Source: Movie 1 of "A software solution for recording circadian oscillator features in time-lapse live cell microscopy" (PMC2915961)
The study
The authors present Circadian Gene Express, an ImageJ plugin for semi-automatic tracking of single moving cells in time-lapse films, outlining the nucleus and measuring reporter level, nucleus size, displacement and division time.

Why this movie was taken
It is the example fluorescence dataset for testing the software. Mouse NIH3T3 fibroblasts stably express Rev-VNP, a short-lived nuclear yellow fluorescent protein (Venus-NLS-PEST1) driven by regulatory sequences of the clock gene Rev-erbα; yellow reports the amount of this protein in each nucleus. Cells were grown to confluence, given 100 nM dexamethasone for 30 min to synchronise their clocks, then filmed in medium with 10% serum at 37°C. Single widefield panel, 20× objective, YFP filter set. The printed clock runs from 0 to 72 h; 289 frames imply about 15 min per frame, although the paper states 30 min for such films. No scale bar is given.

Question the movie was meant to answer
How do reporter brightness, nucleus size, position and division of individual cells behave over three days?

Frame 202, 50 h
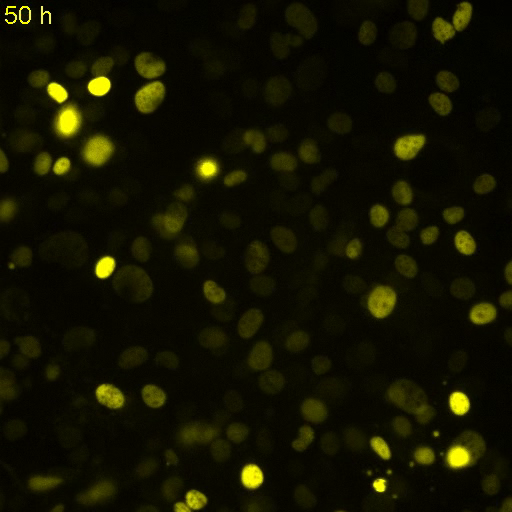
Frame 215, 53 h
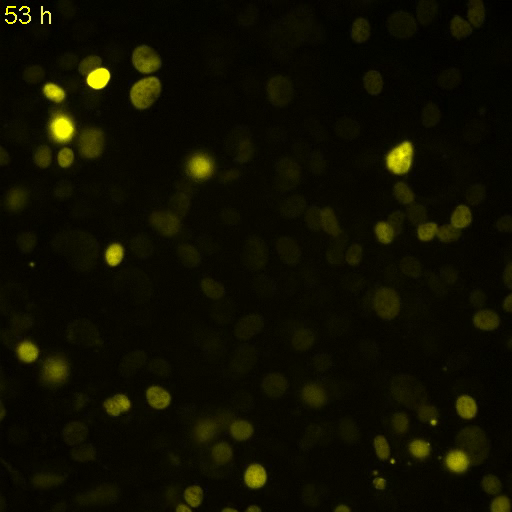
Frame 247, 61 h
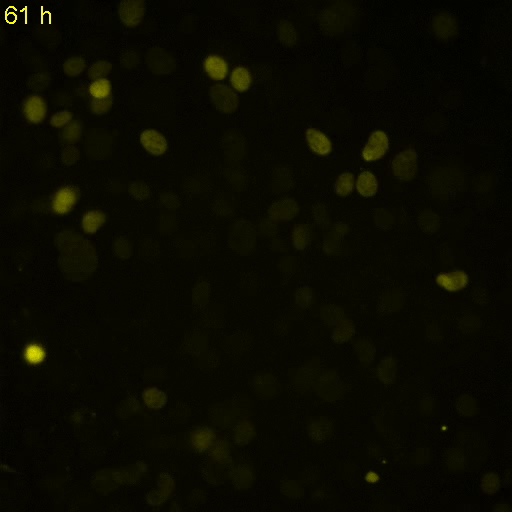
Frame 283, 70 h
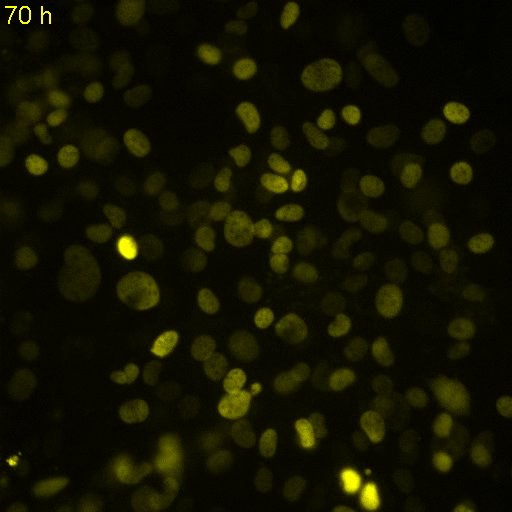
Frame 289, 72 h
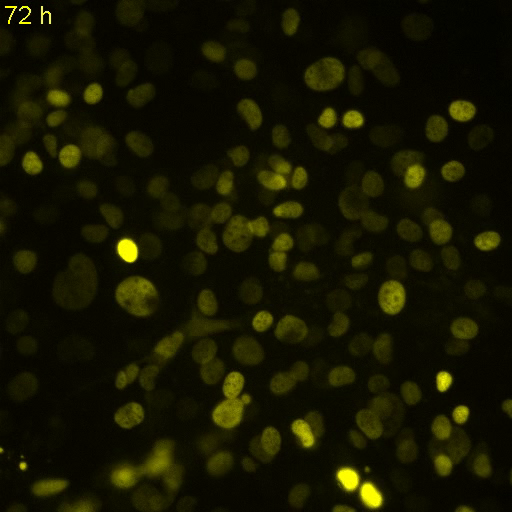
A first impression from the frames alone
Repeated loss and recovery of nuclear reporter in one spread interphase cell. The notes record loss of about two thirds of the nuclear signal, refilling of the same nucleus within about half an hour, then a second spill about 4 h later that reveals the whole spindly cell. The cell stays spread and produces no daughters, which fits nuclear envelope rupture and repair. It is unusual here because the cells are on a flat dish with no imposed confinement, and the nucleus stays pointed at one end between events, as if under local strain. For clock tracking it creates a sharp false trough.

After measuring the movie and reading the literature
A fibroblast nucleus leaks, refills, then leaks again
In one flat mouse cell (1 cell, 2 leaks, 1 recovery seen), the glowing nuclear protein spilled into the cell body, the same single nucleus refilled within about half an hour without dividing, and it spilled again 3.75 hours later, as expected if the nuclear wall tore, resealed and tore again.

Limits first. This is one cell, with two spills and one observed recovery. There is no envelope or DNA marker and no inhibitor, so a tear, its repair and its cause cannot be tested here.

The reporter is a short-lived yellow protein with a nuclear import signal; it should leave the nucleus only if the barrier fails, import stops, or the cell divides or dies. Between frames 272 and 273 one spread fibroblast loses 56% of its mean nuclear signal. Protein appears first in a tail at the lower left, then in a lamella at the upper right. Nuclear loss and cytoplasmic gain balance within about 10%. By frame 275 the same single nucleus is back to 88% of its earlier mean. At frame 288 it spills again, in the same order and outline, with 84% of signal kept in an incomplete mask. Then the film ends.

Neighbours do not dip, frames are not repeated, nothing in the target saturates and field shifts are below one pixel. Event 1 is not mitosis: divisions in this film give two bright daughters, and this cell gives none in the following 3.5 hours.

The best explanation is rupture of the envelope in interphase with resealing. Several measurements temper it. Only about a third of the first-step refill is matched by cytoplasmic loss, while total signal jumps, so newly made protein probably helped. The lamella clears over about two hours. A bright tip lies where the first tail leaves: 1.5 to 1.6 times the opposite end, against a median of 1.05 to 1.08 in other nuclei, though one other nucleus reached that level. No bleb is resolved, and the tip had mostly evened out before event 2. Local strain is a guess.

Event 2 may instead be the start of death: at least two other cells in this film spill and do not recover, and a filled Movie 2 cell blebs apart. Import failure without a tear remains possible for both.

Among 81 bright candidate drops viewed, many of them mitoses, moving or dying cells, only event 1 clearly refilled as one nucleus. Neither other movie showed a case, but rescaling in Movie 2 and sparse viewing of Movie 3 make these weak tests.

The paper's text and four figures do not report it. Repeated rupture of wild-type mouse fibroblast nuclei is already published, so lack of imposed confinement does not make this unusual. What remains is a modest warning, from one cell, that leaks can make false troughs in clock traces.

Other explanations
(1) Mitosis: under 3% for event 1. Mitoses in the same film (for example frames 12, 13, 52, 83, 84, 90, 196) dissolve the nucleus and give two bright daughters; here one nucleus returns. About 8% for event 2, since the film ends. (2) Early cell death: under 4% for event 1. About 15% for event 2: at least two cells in this film spill and never recover, (x=82,y=410) at 181, disintegrating from about 194, and (x=457,y=276) at 278; a Movie 2 cell with filled cytoplasm blebs apart by frame 5. (3) Failed import or raised export with an intact envelope: about 10%. The drop takes one to two frames and starts as a tail at one end, which favours a breach; the slow lamella clearing keeps this open. (4) Overlapping neighbour lighting up: under 2%; nuclear loss matches cytoplasmic gain in 2 of 2 spills. (5) Focus, illumination or compression artefact: under 2%.

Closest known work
Nearest opened: PMC13761373 (passages): wild-type mouse embryonic fibroblasts with NLS-GFP show multiple ruptures, all in the same nuclear bleb. Same: mouse fibroblast, nuclear reporter, repeated rupture of one nucleus. Differs: blebs resolved there, only a bright tip here; not NIH3T3 or a clock reporter. PMC7529418 (passages): review; spontaneous ruptures without mechanical stress in cultured cells, repeated rupture-repair cycles in lamin-deficient MEFs, without blebs, lasting about 30 min (lamin A-expressing) to 240 min. PMC12669966 (passages): ruptures of blebbed MEF nuclei followed with NLS-GFP. Abstract only: PMC8657813, PMC5527285. Left as new: only one instance in an NIH3T3 clock-reporter film and its warning for clock traces; no search hit reported that (searches were limited).

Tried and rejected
Threshold tracking lost the nucleus in several frames; replaced by seeded segmentation. A possible third spill at frames 255-261 was rejected: neighbouring and out-of-focus dim objects near the circadian low. Drop screen in Movie 1: 125 candidates, 81 bright ones viewed. It recovered both target spills, many mitoses and deaths; 1 of 81 (event 1) shows clear refilling of a single nucleus. Candidates at frames 12 and 13 gave two daughters in wider crops; one at 72 (x=146,y=100) stayed unclear. The screen is not exhaustive and many candidates are moving or defocused nuclei, so it gives no rate. The later tripling of reporter was not credited to rupture; it was already rising about 10% per frame. Conservation across the whole refill was tried and failed (total rises); conservation is claimed for the spill step only.

